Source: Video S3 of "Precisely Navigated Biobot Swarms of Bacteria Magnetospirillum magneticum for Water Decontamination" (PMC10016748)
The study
The authors grow M. magneticum strain AMB-1, a spiral bacterium with flagella that makes chains of magnetite crystals (magnetosomes) inside the cell. They apply a custom-made rotating magnetic field, film the cells in different aqueous solutions, and test them for removing a pesticide from water.

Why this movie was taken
It is the motion study in growth medium; companion movies use other waters. Unmodified cells were centrifuged, moved to fresh medium and filmed at 100× on an inverted microscope with two pairs of coils. The field (3 Hz, 5 mT) was set by joystick. No fluorescent marker is described. After a title card, four panels are shown, each with a joystick icon whose red arrow gives the commanded direction: right (top left), up (top right), left (bottom left), down (bottom right). Coloured lines are tracks of followed cells, added by tracking software. Scale bar 10 µm. The frame interval is not stated and no clock is visible in the frames supplied.

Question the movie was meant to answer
How do the bacteria in growth medium move under each joystick setting, and how does their path relate to the commanded direction?

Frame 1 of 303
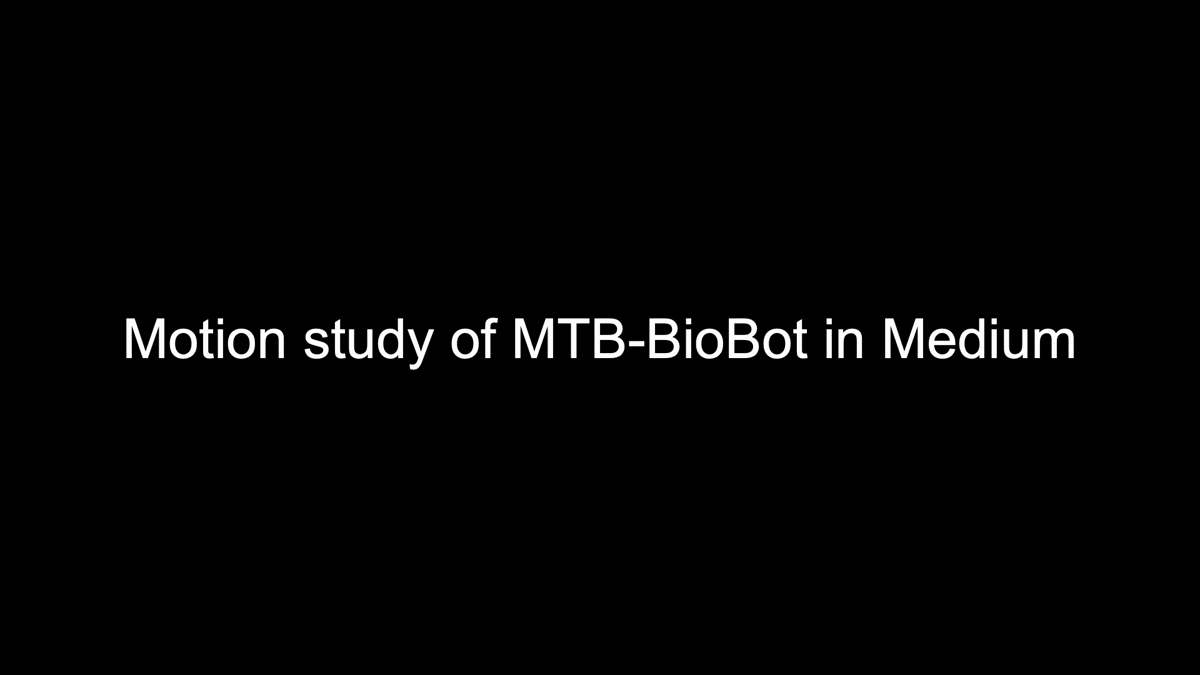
Magnetospirillum magneticum AMB-1 is a spiral bacterium that carries its own compass. From other work, it builds membrane-bound magnetite crystals, the magnetosomes, and an actin-like filament of MamK helps hold them in a chain along the cell's long axis. Summed along the chain, their moments let an outside field twist the whole cell into line. That torque steers but does not push: in a uniform field there is almost no net pulling force, so travel normally comes from the flagella at the two poles, whose rotary motors turn on ion flow across the membrane. Because AMB-1 can swim with either pole leading, alignment alone fixes an axis rather than a heading.

The 3 Hz, 5 mT rotating field adds another possibility. A cell that follows the rotation could roll or tumble along a nearby surface, or its helical body could act as a screw, moving even without flagellar thrust. The experiment asks whether cells in growth medium follow four commanded directions, and comparing their paths should help separate steering, field-driven propulsion and free swimming.

No bacteria are visible yet; this frame is only the title card naming the medium condition, so the cells' motility, alignment and response to the field are all still unknown.

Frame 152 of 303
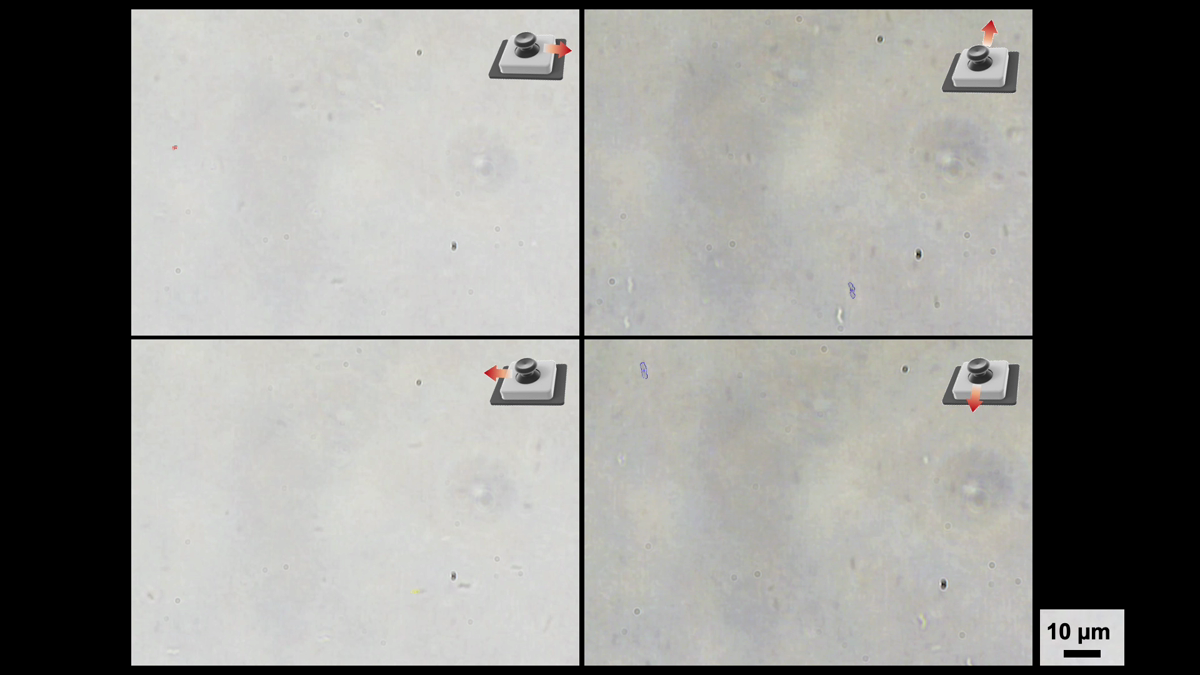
The bacteria are now in view, and many are lying along the commanded axis. In the right and left panels several faint cells lie roughly horizontal, while in the up and down panels the clearest ones stand near vertical, with a few tilted. Cells sharing an axis that changes with the command is what magnetic torque on the magnetosome chain would produce. It shows alignment but not yet thrust.

Orientation also cannot settle the mechanism. A cell tumbling end over end in a vertical plane would project onto this same axis, alternately long and foreshortened, much like a swimmer held in line.

Directed travel is still unproven: the tracking marks are no longer than about a cell length (the outline in the up panel is about 4 µm), so following has probably just begun. The compact dark specks and small rings are probably dirt in the optics, not cells: they keep one arrangement in all four panels and also in the companion movie in distilled water. They would stay fixed even if the fluid or stage moved, so neighbouring untracked cells will have to serve as the control for drift.

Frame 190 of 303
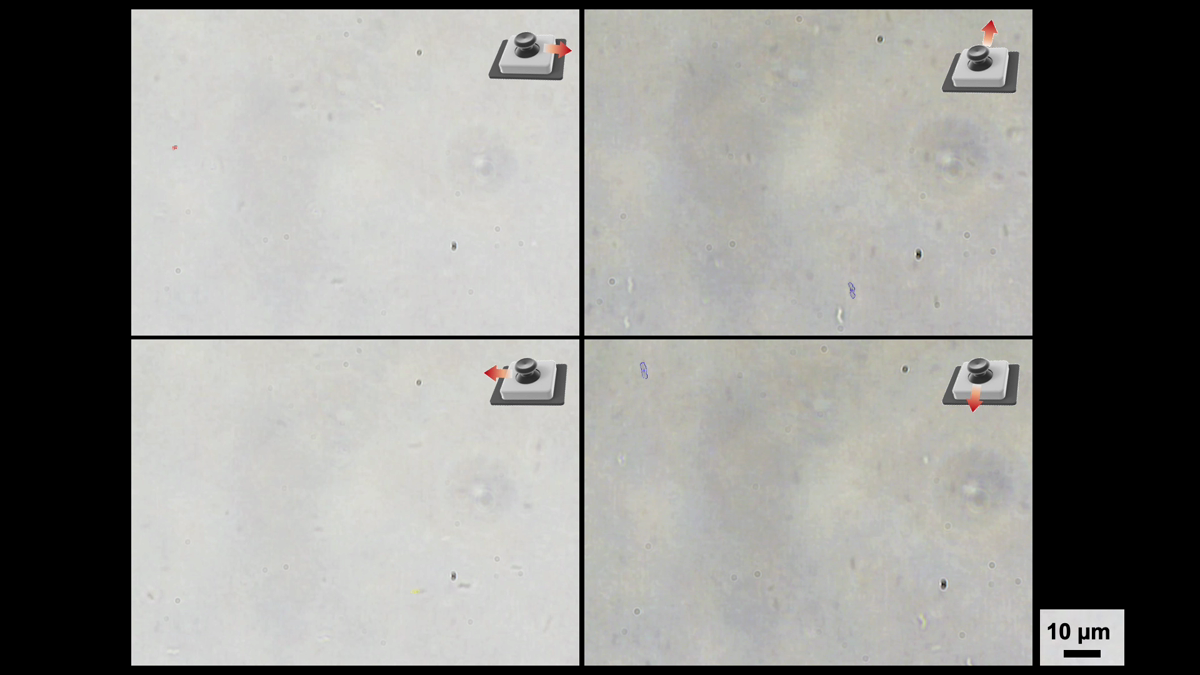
The bacteria show no movement over this interval: the tracked cells, the bright curved cell beside the one in the up panel, and the faint out-of-focus cells all keep the same place, tilt and shape. This is probably a held image at the start of tracking, not a physiological arrest. Even cells with stopped flagella should jiggle and turn slightly by Brownian motion, and magnetosome-bearing cells following a 3 Hz field should change their projected orientation. It is unlikely that swimming, drift and thermal motion would all stop together in four panels.

The stillness therefore says nothing about flagellar activity or the cells' response to the command. It also limits the earlier alignment reading, which now rests on what is effectively one instant, so a stable axis cannot yet be told from a single phase of rotation. Longer tracks, compared with the movement of untracked neighbours, are still needed to show directed travel.

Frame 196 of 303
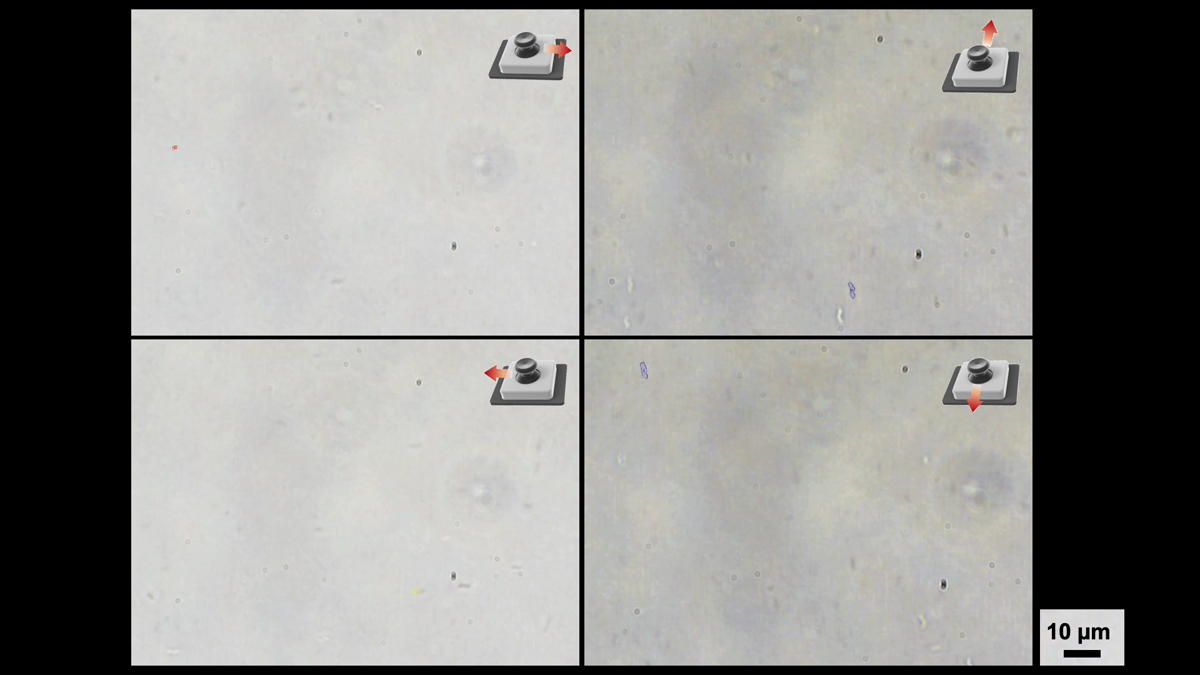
The bacteria again show no response over this interval. The tracked cell in the up panel and its bright curved neighbour keep the same spacing, tilt and bend, the followed cells in the other panels stay in place, and no track lengthens. Because even the faint untracked cells lack Brownian jitter, this still looks like a held image, so it neither supports nor weakens flagellar thrust, field-driven rolling or screw-like propulsion.

The untracked cells matter for what comes next. If fluid flow carried the bacteria, all of them should drift together whatever their own body axis; if each swims along its own axis, neighbours should differ in speed, and any cell not held by the field should go its own way.

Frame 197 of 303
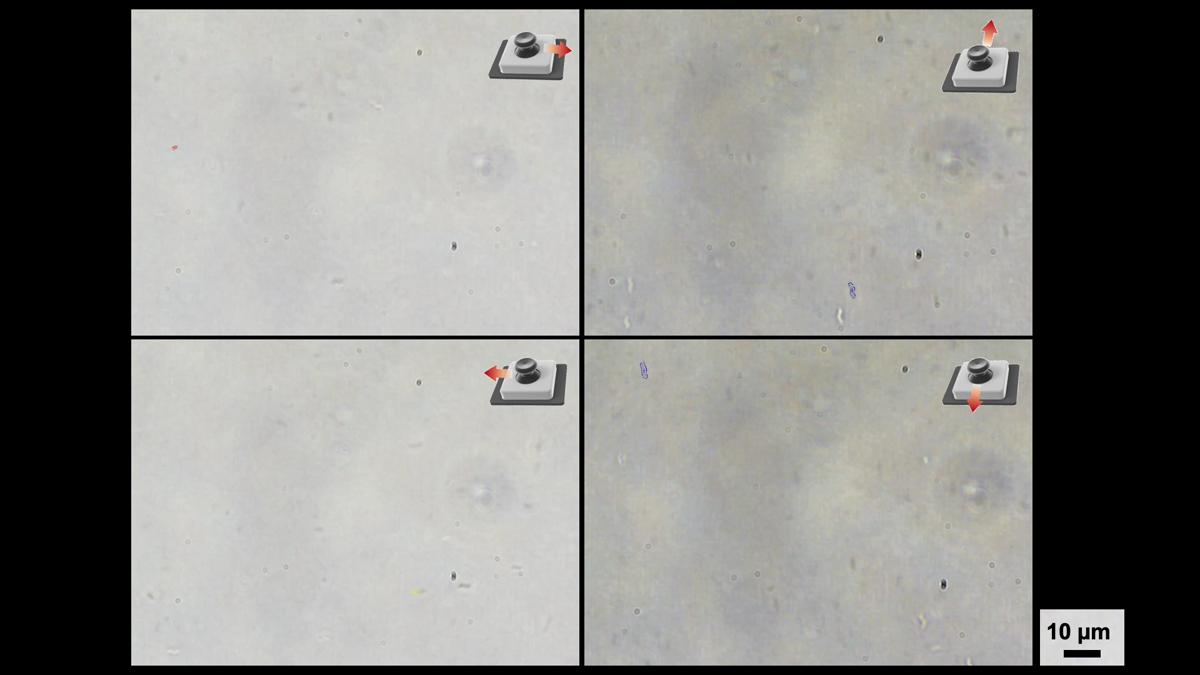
The bacteria show no movement or turning in this single-frame step. The followed cells, the bright curved cell in the up panel and the faint untracked cells all keep their place and tilt, and no track grows. The slight change in background grain is probably video compression, so it tells us nothing about flagellar activity or magnetic torque, and the image still appears to be held.

The followed cells do start on the side of the field opposite the commanded direction: toward the left for "right", low for "up", right of centre for "left" and high for "down". That leaves each one room to travel along the command, but it probably reflects which cells the authors chose to follow. It is not evidence of a response. If these cells later advance, their untracked neighbours will show whether the behaviour is shared across the population.

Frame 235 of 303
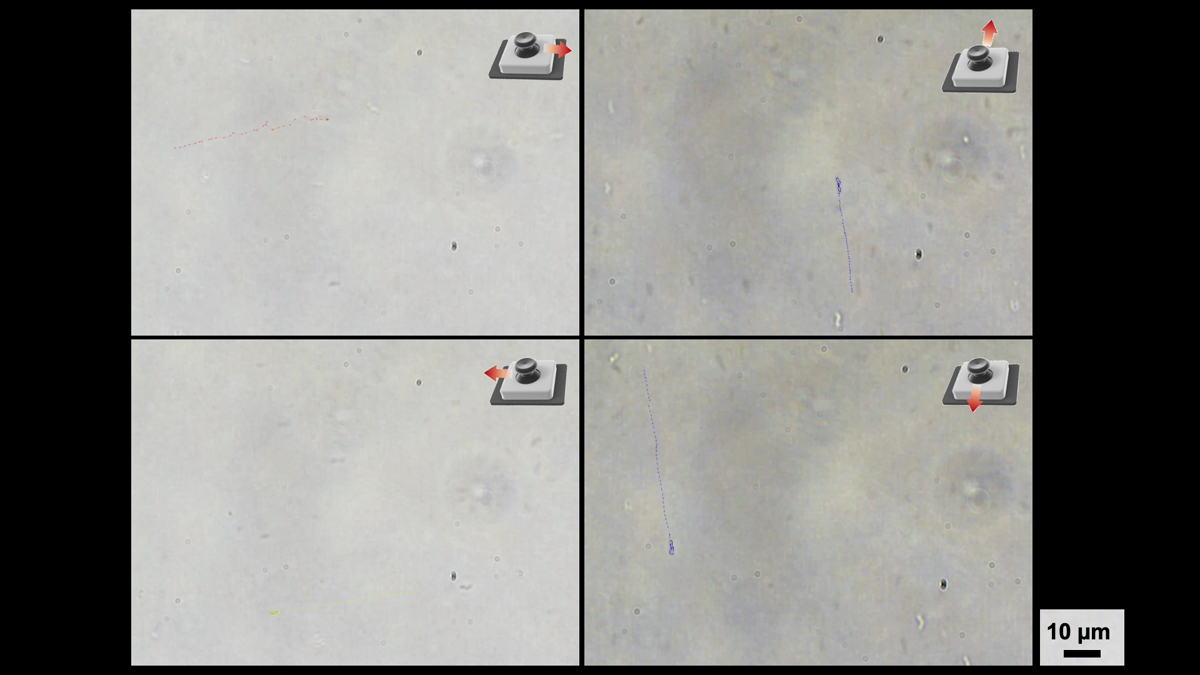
The bacteria now swim along the command as a population. The followed cells cover roughly 43 µm for right, 31 for up, 40 for left and 50 for down, and many untracked neighbours join them: about 40 cells across the four panels move within 20° of the same tilted axes, all in the commanded sense. None runs the opposite way along the axis. The jagged rightward trace is a tracking fault, because the faint cell glides smoothly while its outline hops around it.

About eight other cells cross obliquely, some partly against the command; several clearly point along their own paths. These are probably swimmers with weak or absent magnetosome chains. Their independent courses, the several-fold range of speeds among aligned neighbours, and cells in every panel that stay in place make bulk flow a poor explanation.

Most clearly resolved aligned cells stay elongated along their paths without regular foreshortening, which argues against sideways rolling and end-over-end tumbling. Flagellar thrust along a magnetically held axis is the likely drive. One image in about six repeats, suggesting 25 per second shown at 30; on that assumption cells swim at about 10–40 µm/s, reaching the 44 ± 14 µm/s reported for AMB-1 in growth medium (PMC11293504). A passive 3 Hz screw, gaining at most one helical pitch per turn, would be too slow for the faster cells.

The paths veer about 7–11° counterclockwise from the command in slow and fast cells alike. Tracks in the distilled-water movie lean the same way by 7–9°, so camera-to-coil misalignment is the likeliest cause.

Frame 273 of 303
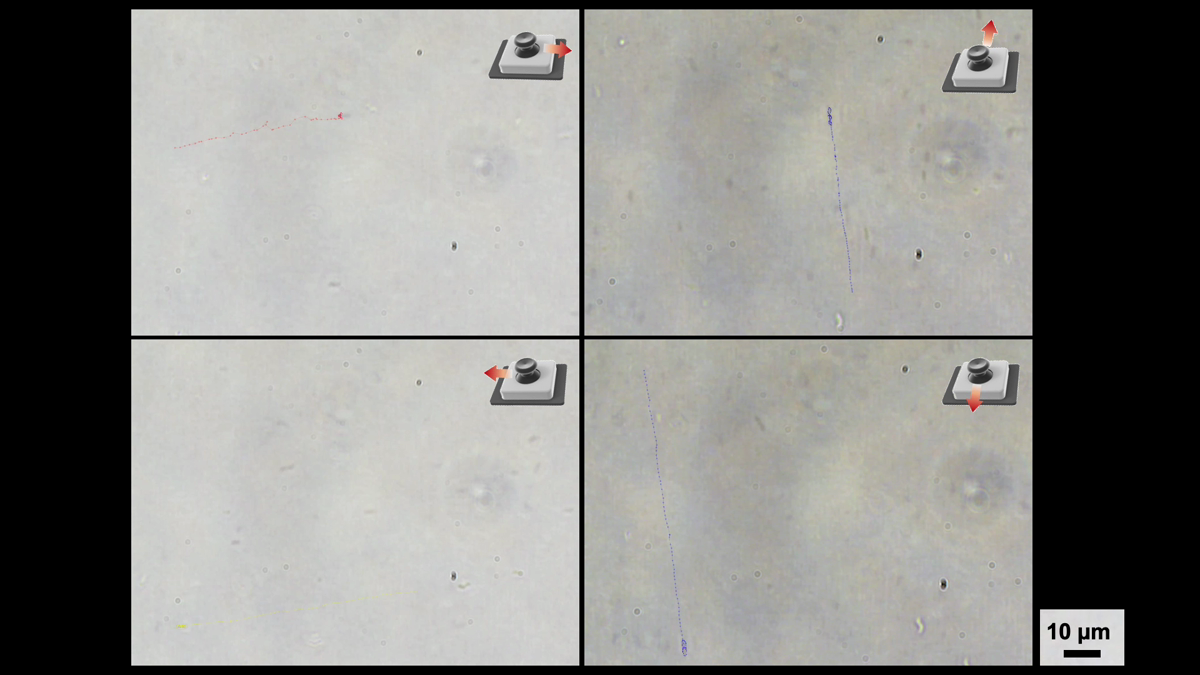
The bacteria keep swimming along their commands until each recording runs out. The rightward panel stops as a whole about six frames into the interval, so its followed cell gains only about 3 µm; it did not stall. In the other panels the followed cells add roughly 19 µm (up), 25 (left) and 27 (down) before every cell freezes together near frame 259. Held final images, not stopped flagella, explain this.

Final displacements are about 46 µm right, 48 up, 64 left and 76 down. The down cell outpaces the up cell over about the same number of frames, and untracked neighbours range several-fold in speed, probably reflecting differences in flagellar thrust. New cells that enter on the command axis, about 30 in all during this interval, still go only the commanded way, while a few oblique swimmers continue on their own courses.

The shared heading means that the field does more than fix an axis. Either these cells share a swimming polarity, so that most drive toward the same magnetic pole, or the rotating field adds a directional push.

In the left panel a cell lying near the command axis changes its bend yet goes nowhere. It is probably attached, or aligned without effective thrust; the curved cell in the up panel likewise shifts its tilt slightly without travelling.

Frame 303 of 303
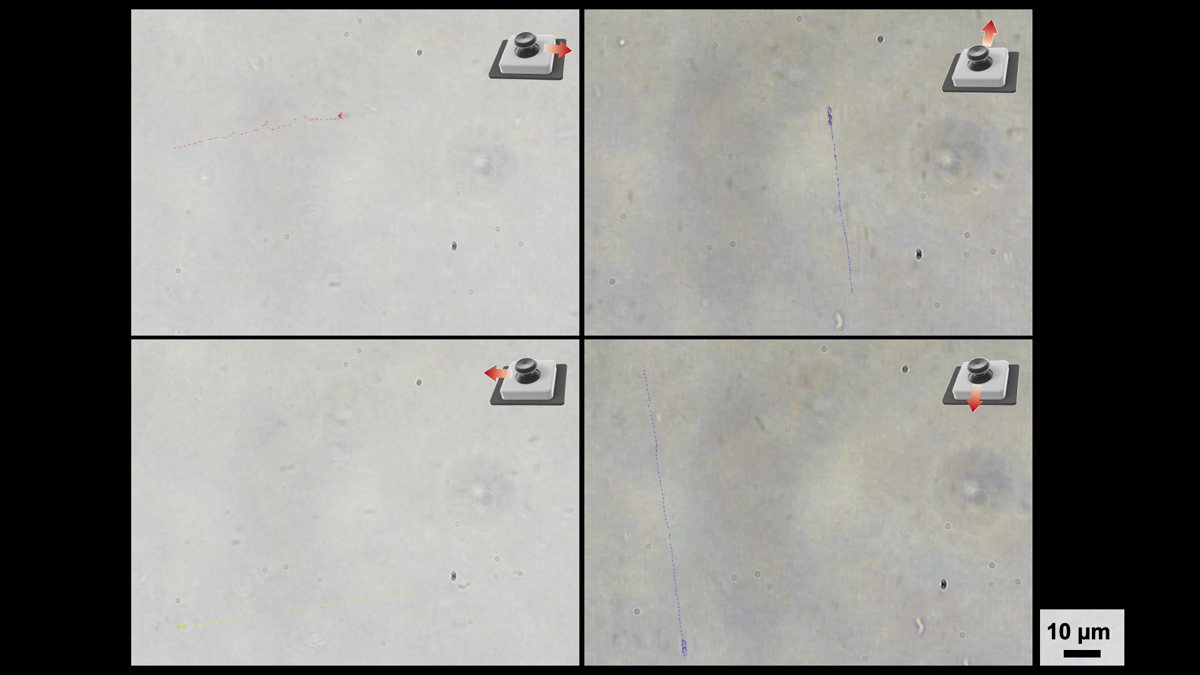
The bacteria do nothing further here: all four followed cells, the curved cell in the up panel and the faint untracked cells keep their place and tilt, and no track lengthens. The absence of even Brownian jitter fits a held final image, so it says nothing about whether the flagella were still turning.

The finished tracks show one cell per panel, but they represent the aligned population: the untracked cells moving on the command axis went the same way. They were probably driven by flagellar thrust along an axis set by torque on the magnetosome chain. One-way swimming is not what a purely axial population would do. In the related M. gryphiswaldense, growth in an oxygen gradient under a magnetic field selects cells that favour one pole, and the axial state may partly be an artefact of laboratory cultivation (PMC13154873). A similar bias in this AMB-1 culture is one possible explanation; a directional push from the rotating field is another.

Reversing the command on the same cell would test heading, and repeating it with non-flagellated cells would separate steering from thrust.

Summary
M. magneticum AMB-1 combines a compass with a motor. From other work, the magnetosome chain transmits magnetic torque to the cell body, and flagella at the two poles supply thrust. After the title card, frames 152 to 197 hold one image, with many cells lying near the commanded axis but without Brownian jitter. From just after frame 197 the bacteria swim. The four followed cells advance along their commands by about 31–50 µm by frame 235, and many untracked neighbours travel the same tilted axes, all in the commanded sense. Each panel then freezes as a whole when its recording ends: right at about frame 241, the others near 259. Final displacements are about 46 µm right, 48 up, 64 left and 76 down. Most clearly resolved aligned cells stay elongated along their paths without regular foreshortening, which argues against sideways rolling and end-over-end tumbling. A minority swim obliquely, and some cells stay in place, so flow is a poor explanation. Flagellar swimming along a magnetically held axis is the likely drive, though thrust is inferred.

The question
In growth medium the bacteria travel close to the commanded direction along nearly straight paths, about 7–11° counterclockwise of it. The jagged rightward track comes from the tracking outline, not the cell. Frames 197, 235 and 259 show start, progress and finished tracks. The answer holds beyond the four followed cells: in frames 197–235 about 40 of some 49 moving cells run within 20° of the shared axes, and none runs the opposite way along them. If the repeated images mean a 25-per-second recording shown at 30, speeds are about 10–40 µm/s, reaching the 44 ± 14 µm/s reported for AMB-1 in growth medium (PMC11293504). No command is changed during a track, so turning of a single cell is not shown.

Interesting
First, aligned cells swim one way only, although AMB-1 can lead with either pole. The culture may share a swimming polarity, as M. gryphiswaldense does after growth in an oxygen gradient under a field (PMC13154873), or the rotating field may add a directional push. The one-way pattern is clear; its cause is uncertain. Reversing the command on the same cells, and testing cells without flagella, would separate these.

Second, a minority of cells ignore the command. Oblique swimmers, several clearly pointing along their own paths, are probably motile but weakly magnetic. Other cells stay in place, including one near the command axis in the left panel that changes its bend; they may be attached or lack effective thrust. I am fairly sure of the behaviour, less of the cause. Imaging magnetosomes and flagella in the same cells, with gentle flow to reveal attachment, would test this.

Third, all paths veer the same rotational way, in slow and fast cells alike, and tracks in distilled water lean similarly by 7–9°. Camera-to-coil misalignment is therefore likelier than a chiral interaction with the glass. Measuring the field axis at the camera would settle it.

